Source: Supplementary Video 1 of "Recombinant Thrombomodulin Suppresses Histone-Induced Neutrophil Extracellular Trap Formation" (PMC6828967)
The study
The authors expose neutrophils, freshly isolated from the blood of healthy human volunteers, to extracellular histones H3 and H4. They ask whether this leads to release of neutrophil extracellular traps (NETs, chromatin carrying neutrophil proteins), and whether recombinant thrombomodulin (rTM, an anticoagulant protein) changes the response.

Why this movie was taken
It is the live viability assay. Neutrophils sit on poly-d-lysine-coated culture slides. Calcein acetoxymethyl ester (1 µM, green) labels live cells; propidium iodide (2 µM, red), a DNA dye, labels dead cells. Three panels side by side, labelled left to right: rTM treatment (rTM without histones), Histone H3 + H4, and H3 + H4 + rTM. There is no untreated panel. Fluorescence microscopy, one image per minute; the printed clock runs from 0h00m to 3h00m. Each panel has a white scale bar, but its length is not stated. The histone and rTM doses used for this movie are not stated.

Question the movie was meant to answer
How do the live and dead cell signals, and the shape of the labelled material, change over time in each of the three conditions?

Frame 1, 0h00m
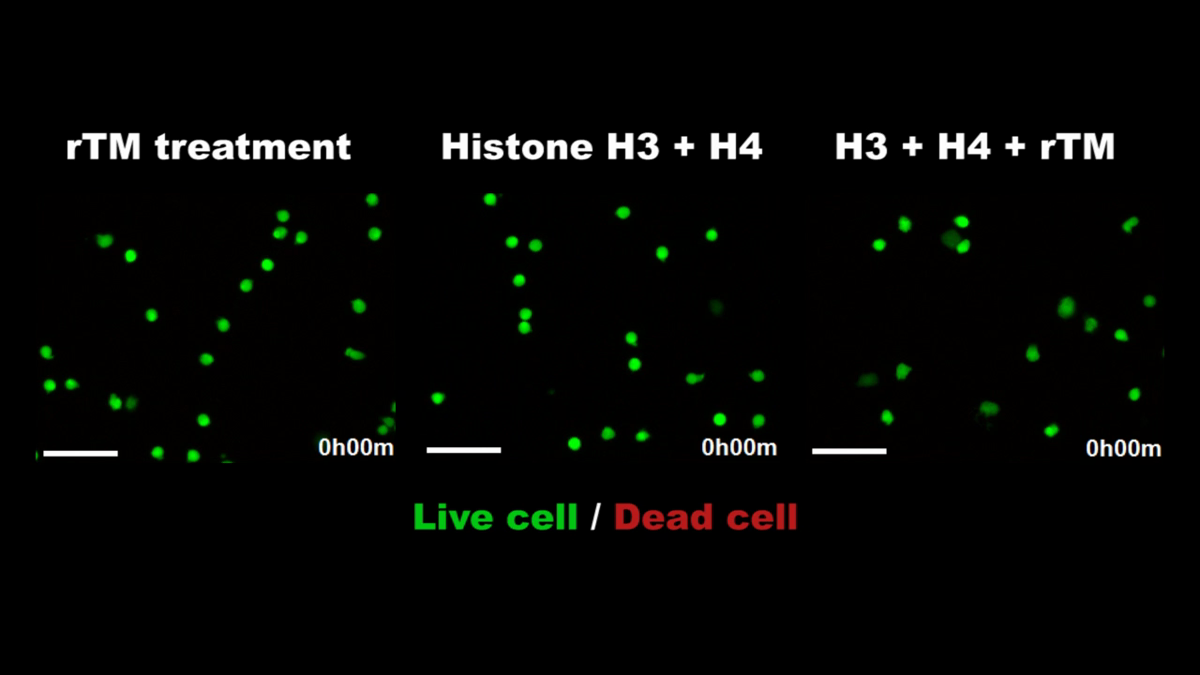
The neutrophils begin this assay alive, with intact membranes, in all three conditions. Their esterases have cleaved calcein AM into a fluorescent product that the sealed plasma membrane holds in the cytoplasm, and no propidium iodide signal is evident, so the dye has not visibly reached DNA.

Neutrophils are short-lived blood phagocytes with a lobed nucleus and granules carrying elastase and myeloperoxidase. They normally crawl, engulf microbes and degranulate; under some stimuli they decondense their chromatin and expel it as NETs. Extracellular histones H3 and H4 are strongly cationic, and in other work they bind and permeabilise membranes and activate leukocytes. Thrombomodulin is known to bind histones, so rTM might intercept them. The test is whether histones make cells lose calcein and expose DNA, and whether rTM changes that. Propidium iodide alone cannot separate a NET from a ruptured cell, so the shape of the DNA will matter.

Most cells are compact and round, as expected of freshly settled neutrophils, but a few in the histone panel extend short protrusions, showing an active cytoskeleton. Several cells given histones plus rTM look dimmer and broader, probably because they are spreading thin on the poly-d-lysine, although uneven loading or focus could also explain this.

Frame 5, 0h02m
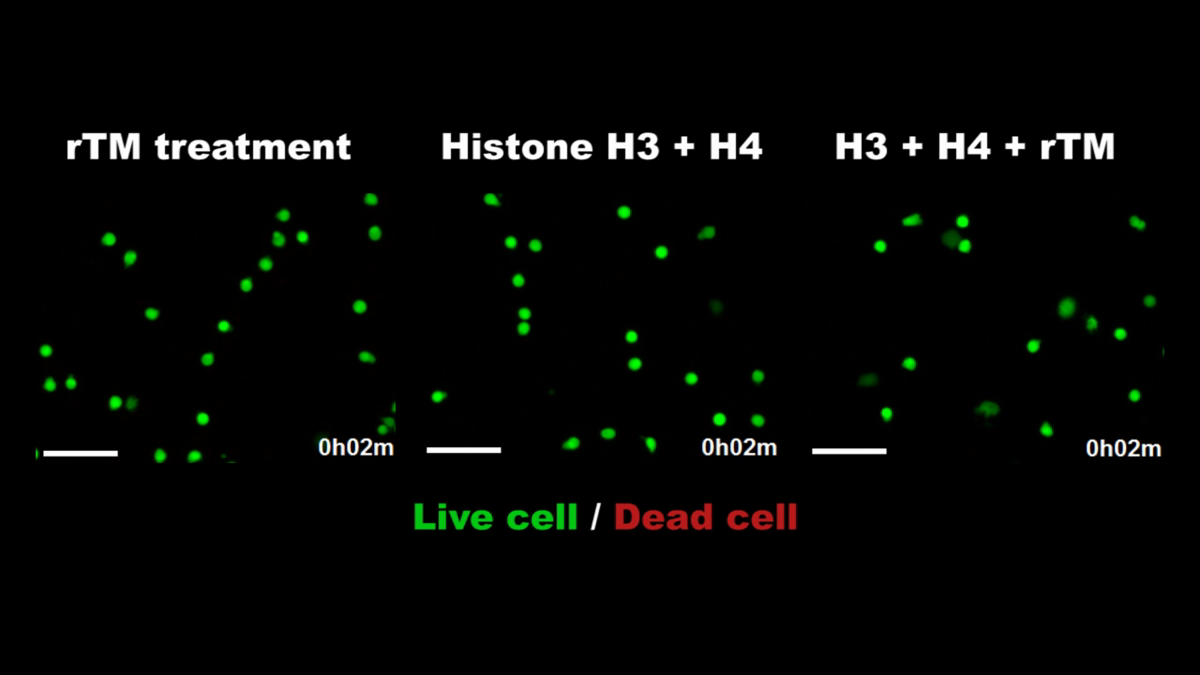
The neutrophils are alive and motile in all three conditions, cycling between spreading and contraction within a minute or so. With histones plus rTM, two broad, irregular cells round up and brighten by 0h01m, then begin to protrude again, while a neighbour stretches out sideways. With histones alone, one round cell elongates and dims as another retracts its protrusion. With rTM alone, an elongated cell shifts about one cell width and rounds up.

In crawling neutrophils generally, Rac-driven actin polymerisation pushes out the front and RhoA–myosin II contraction pulls in the rear; that cycle probably operates here. Because motility also occurs without histones, it may partly reflect contact with the coated slide.

Brightening on rounding fits calcein being gathered into a thicker cell, supporting the spreading explanation for those two. The dimmest broad cells barely change, so theirs remains unexplained. No propidium iodide signal appears, so histones have caused no visible permeabilisation yet.

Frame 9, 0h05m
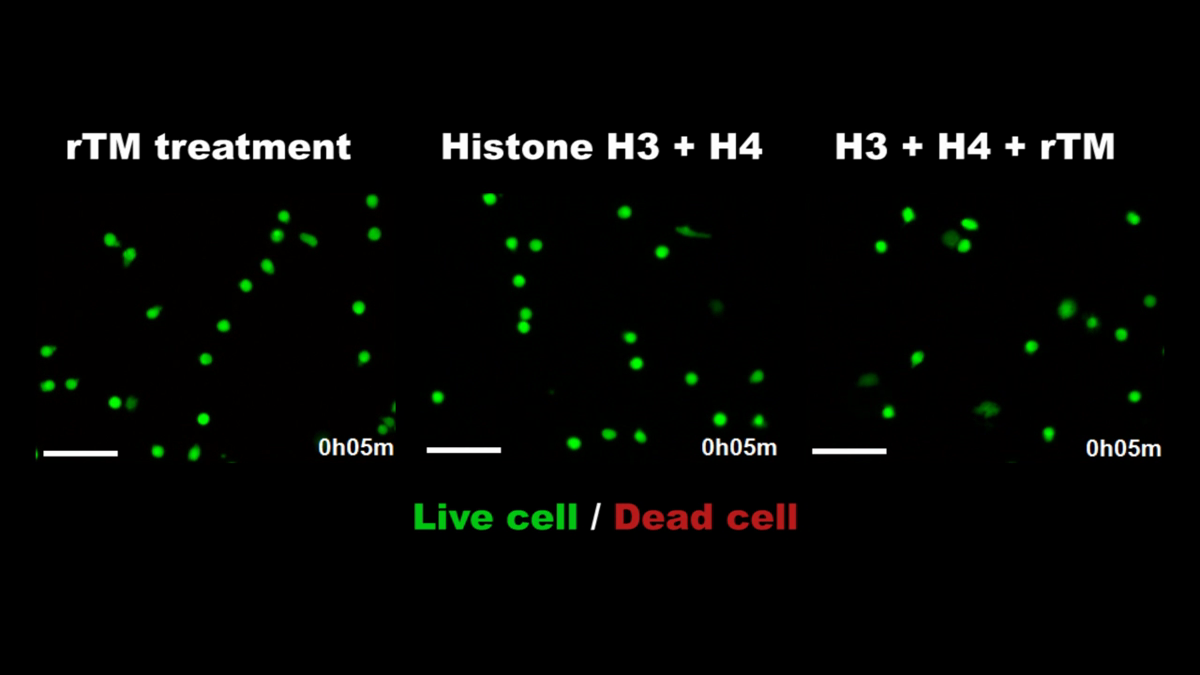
The neutrophils remain alive in all three conditions, and some now polarise and crawl rather than merely change shape. With histones alone, one cell advances a compact body while drawing out a thin, dim tail behind it; probably its rear still sticks to the poly-d-lysine while myosin contraction lags behind the actin-driven front. Another stretches at 0h03m, then pulls itself into a compact form about a cell width away by 0h04m. With histones plus rTM, two cells creep forward with short trailing points. Neighbouring crawlers take different directions, so nothing suggests a shared chemoattractant gradient.

With rTM alone, one cell elongates while its dim neighbour compacts and brightens, so motility still does not separate the treatments. Many round cells hardly move.

The dim, broad cells given histones plus rTM stay in place without cycling, perhaps firmly flattened or poorly dye-loaded. They take up no visible propidium iodide, so they do not read as dead, and no DNA release is evident anywhere.

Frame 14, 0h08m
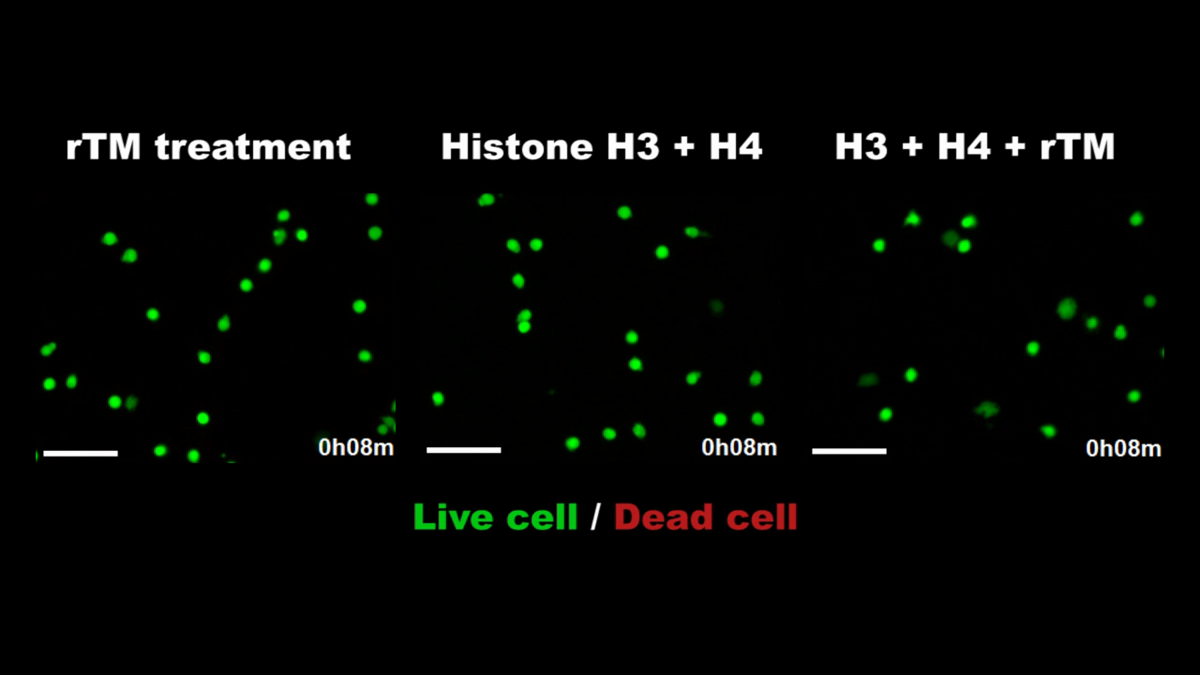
The neutrophils keep crawling but often gain little ground, as though the coated slide holds their rears. With histones plus rTM, two cells advance at 0h06m and draw out thin tails, but by 0h07m both bodies have moved back toward them. The rear attachments probably held while the fronts let go, so contraction pulled the bodies backward. With histones alone, the long-tailed cell instead shortens its tail by 0h08m while its bright body stays near the front, which fits release of its rear.

Another cell given histones plus rTM travels more than one cell width back past its trailing point. It had been advancing away from that point until 0h05m, so it has either been pulled back by the same kind of rear tether or reversed its polarity.

With rTM alone, cells also round up or briefly elongate, so these behaviours still do not separate the treatments. No clear propidium iodide signal appears, and the dim, broad cells keep their calcein, which argues against rapid leakage.

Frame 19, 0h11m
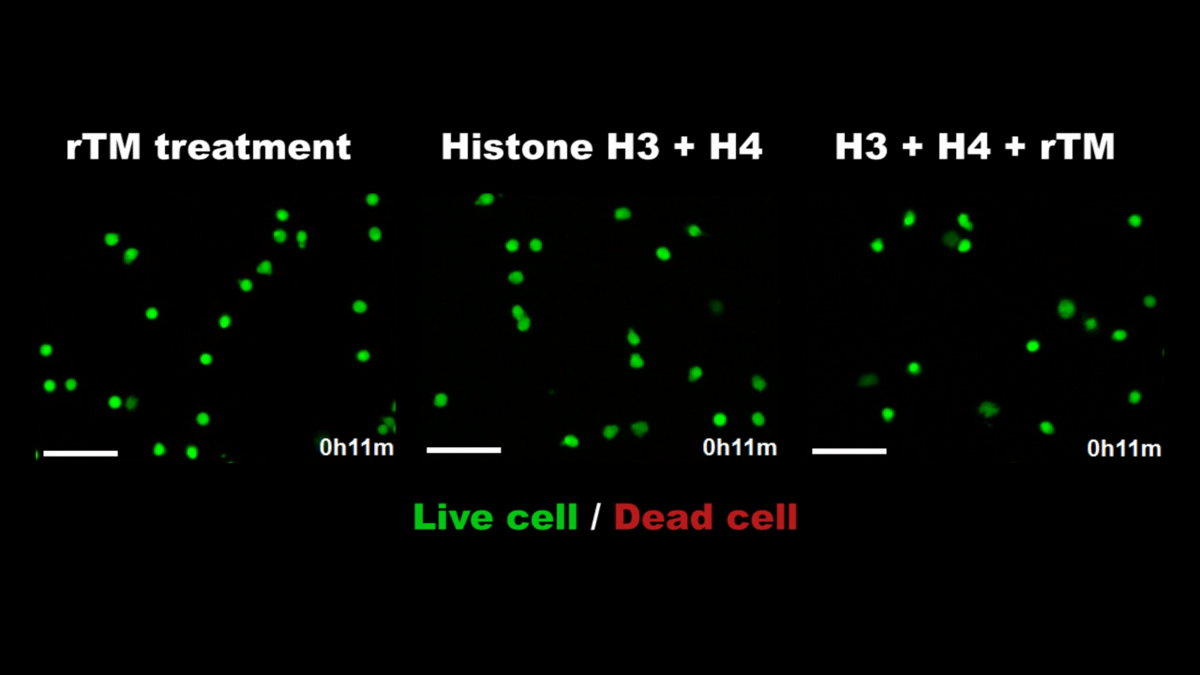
The neutrophils keep remodelling their shape, and under histones alone several now lie flatter. By 0h11m a few of these cells look broader and dimmer, including two neighbours that were compact at 0h08m. Local actin-driven spreading would thin the calcein layer this way. One minute of flattening is within the cycling already seen, so it is not yet evidence of histone injury.

The long-tailed cell in that condition spreads irregularly at 0h09m, then gathers into a compact body with little tail left, supporting rear release and contraction. With histones plus rTM, one cell advances most of a cell width by 0h10m with points at its rear, then partly recoils, again suggesting a tethered rear. With rTM alone, one cell elongates and re-rounds while another spreads.

Faint, stationary cells also occur without histones or without rTM, so uneven dye loading or focus can explain most of them. One differs: the dim, broad cell against a bright pair, given histones plus rTM, has lost about a sixth of its calcein since 0h08m and shows the barest trace of propidium iodide. That may be an early, slow leak. No DNA release is visible.

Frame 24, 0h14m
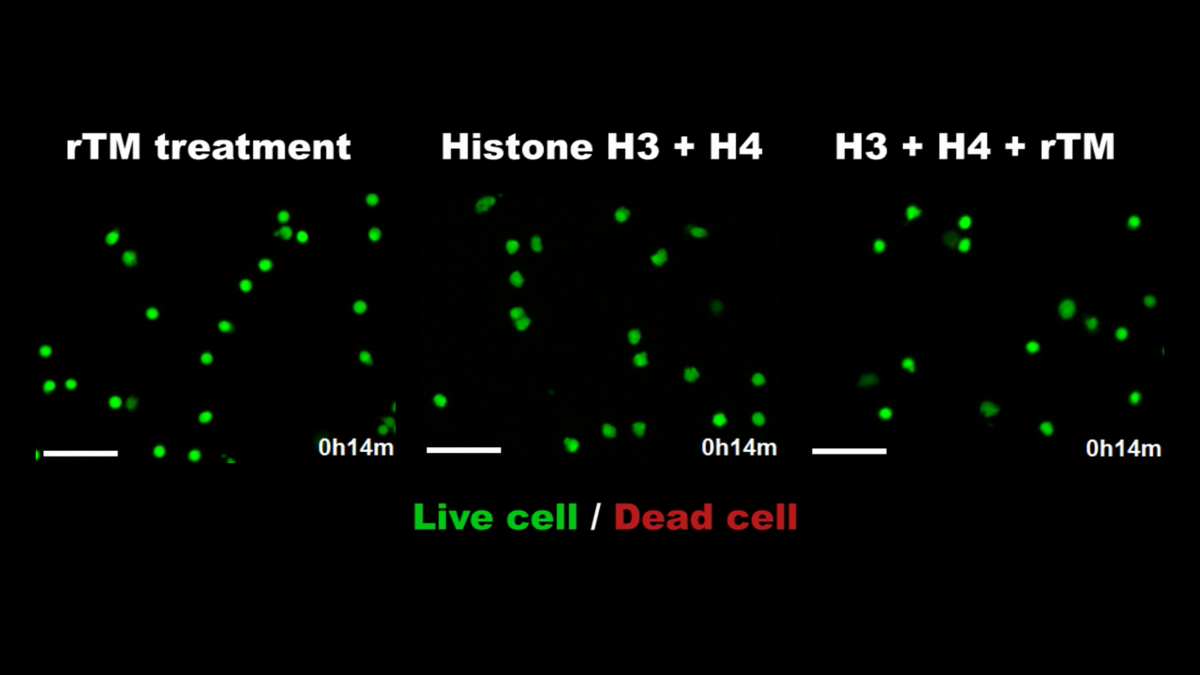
Under histones alone, flattening is becoming common: the typical cell now covers about a fifth more slide than at the start, while cells given rTM, with or without histones, have not changed. The cell nearest the upper edge is broader and dimmer by 0h14m. Another stretches out by 0h12m and remains elongated, and a third spreads only in the last minute. Actin-driven spreading would explain the simultaneous widening and dimming; slight calcein leakage could add to it, but no propidium iodide enters these cells. The pair that had flattened at 0h11m is somewhat more compact again, so at least some spreading is reversible.

With histones plus rTM, the first membrane failure is under way. The dim cell against the bright pair has lost about a third of its calcein since 0h08m, and a small propidium iodide spot is growing at its edge, so dye is reaching its DNA through a slow leak. It began dim and broad, so it may have been compromised before the recording. A neighbour still crawls, trails a long tail at 0h13m and recoils, probably because myosin contraction pulls against a tethered rear.

With rTM alone, most cells remain compact.

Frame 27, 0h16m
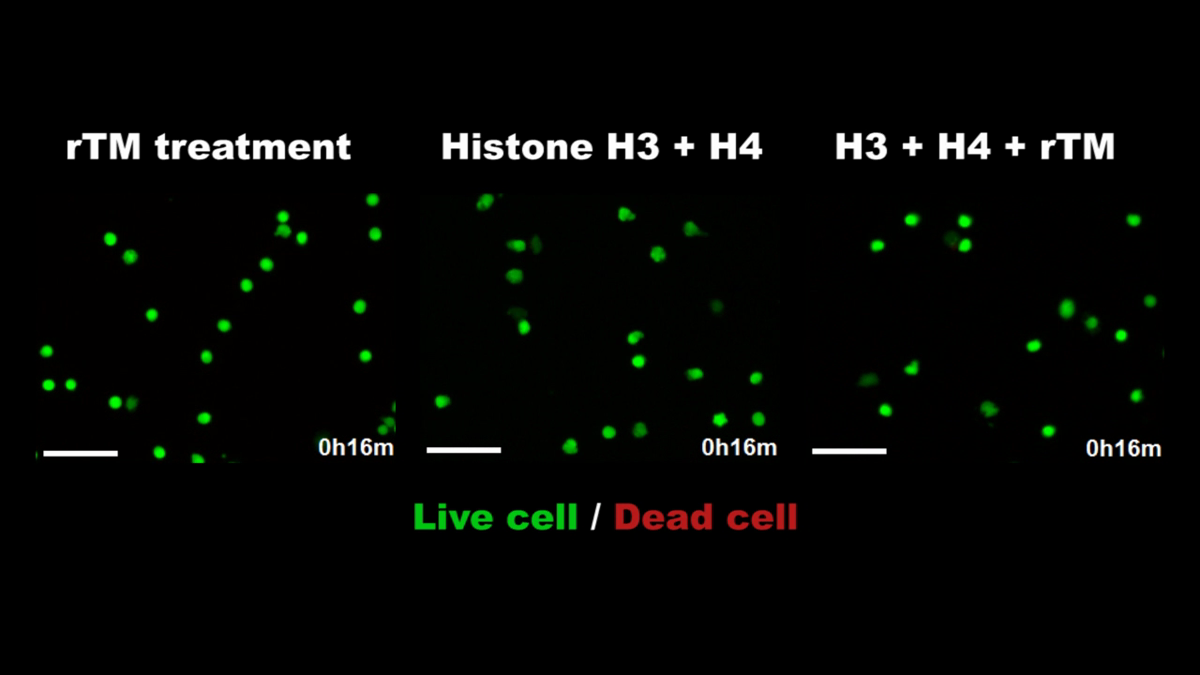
Under histones alone, two neutrophils lose much of their calcein signal, going beyond cycles of spreading and contraction. One, touching a neighbour, is compact at 0h14m, broad and irregular by 0h15m, and only a faint patch by 0h16m. The other, near the upper end of the same row, dims stepwise without widening to match, so spreading alone explains it poorly. Calcein is probably leaking through a damaged membrane, as histone H4 permeabilises human neutrophils in other work (PMC7461478), although extreme thinning or a focus shift remains possible. Neither cell shows propidium iodide, so no NET release can be claimed.

The injury, if real, is uneven: the touching neighbour compacts and brightens, and another cell draws out a short tail, so the motile machinery still works there.

With histones plus rTM, the leaking dim cell has now lost nearly half its calcein since 0h08m, and its propidium iodide spot is clearer. Its loss is far more gradual than the one- to two-minute drops under histones alone, so the wounds may be smaller or repair may partly keep up. Its neighbours change shape only modestly, and cells with rTM alone show no comparable loss.

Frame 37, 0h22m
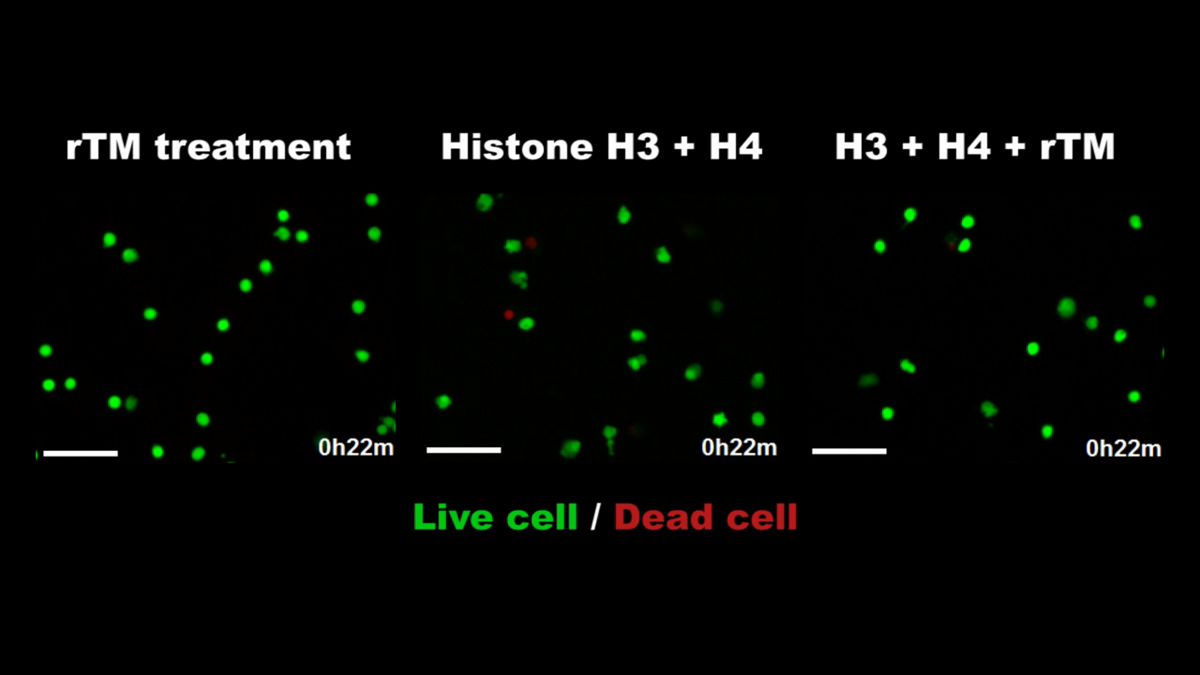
With histones alone, the two neutrophils that were losing calcein have now died. Propidium iodide signal emerges at their positions between 0h17m and 0h18m and strengthens to 0h22m as the remaining calcein disappears. This confirms the suspected leakage and rules out thinning or focus. The two dyes are similar in size, so the short lag probably reflects propidium iodide gradually accumulating on DNA.

The stained DNA is a small round spot, narrower than the former cell body, so the chromatin still looks confined to a condensed nucleus. That fits membrane permeabilisation with the nucleus in place and shows no NET so far.

Two more cells in this condition fade over several minutes, each with at most a trace of propidium iodide by 0h22m, probably following the same path. Their neighbours keep calcein and change shape, and one extends a tail, so susceptibility varies from cell to cell.

With rTM alone, no cell dies. With histones plus rTM, the slowly leaking dim cell is down to about a third of its calcein and its propidium iodide spot has more than doubled since 0h16m, so it too is dead or dying. Protection is incomplete, at least for a cell that already looked abnormal.

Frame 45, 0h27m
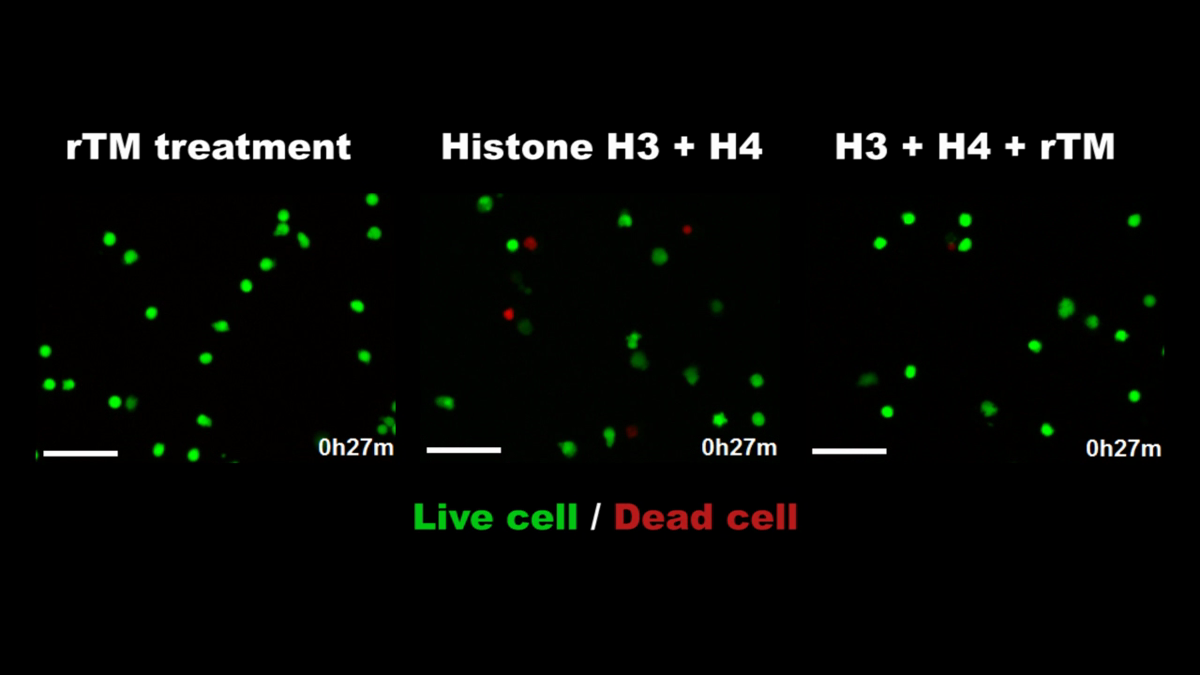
Under histones alone, membrane failure is spreading through the neutrophils one cell at a time. The two fading cells flagged earlier have now died: propidium iodide appears at the upper one by 0h23m and strengthens, while the lower one's trace grows slowly.

Two more cells, one lying between the first two dead cells and the other beside the lower of them, lose most of their calcein between 0h26m and 0h27m. A nearby cell stays bright, so this is not a general focus or illumination change. The abrupt loss, without matching widening, suggests that gradual damage ended in a large leak; propidium iodide has not yet appeared in either.

Stained DNA remains within small spots, one irregular and perhaps lobed, with no NET-like spread. Other cells still work: two stretch into contact and part again, and another rounds up.

With rTM alone, no cell dies. With histones plus rTM, the faint speck persists, but no further cell visibly loses calcein, which favours substantial protection.

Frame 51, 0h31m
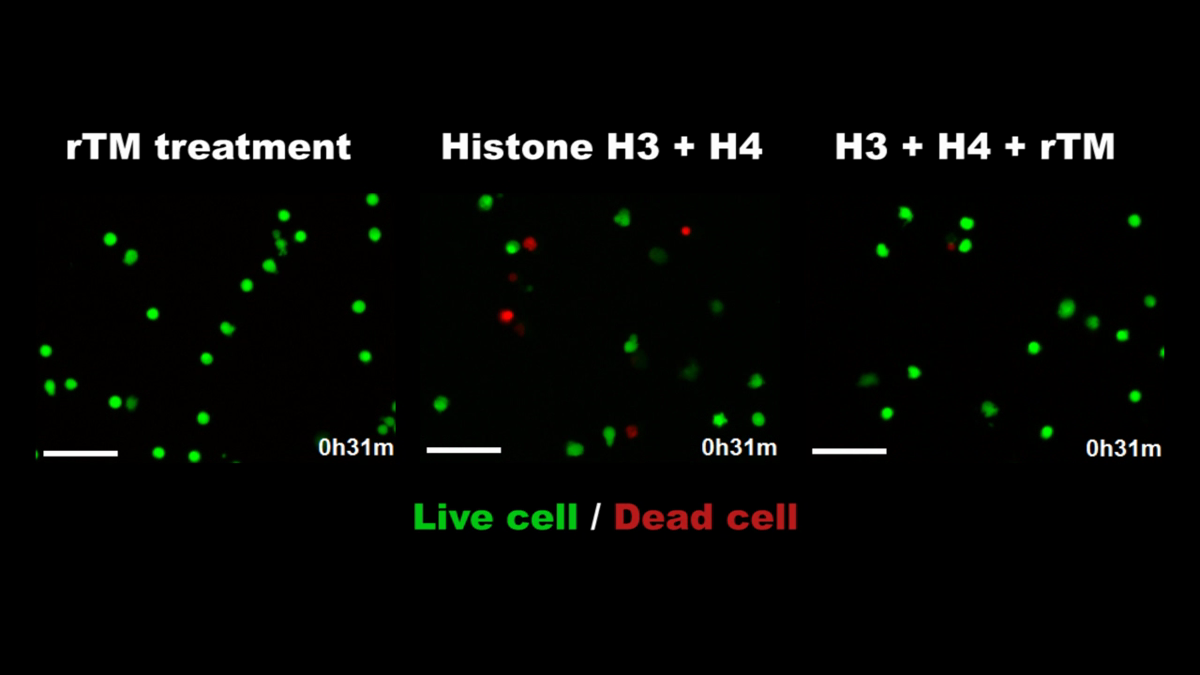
Under histones alone, the two neutrophils that abruptly lost calcein have now died: propidium iodide begins to emerge at both from 0h28m, within a minute or two of the large leak, and is plain by 0h30m. Both signals are still weak and compact, so dye probably continues to accumulate on DNA that has not visibly spread. Beside the upper one, a tiny calcein-positive remnant persists, perhaps a resealed fragment of its cytoplasm.

A second group is now failing. Three broad cells farther along fade over several minutes, most clearly by 0h31m, without matching widening. One of them, touching a bright neighbour, already shows a trace of propidium iodide at 0h31m; the other two exclude it but are probably leaking. The stained spot of the lower early-dead cell looks slightly larger at 0h31m; its nucleus may be swelling, but brighter staining could look the same.

With rTM alone, one cell rounds up by 0h30m, then extends thin, irregular lobes by 0h31m; its dimming fits spreading rather than death. With histones plus rTM, the single dead nucleus keeps brightening and no further cell visibly fails.

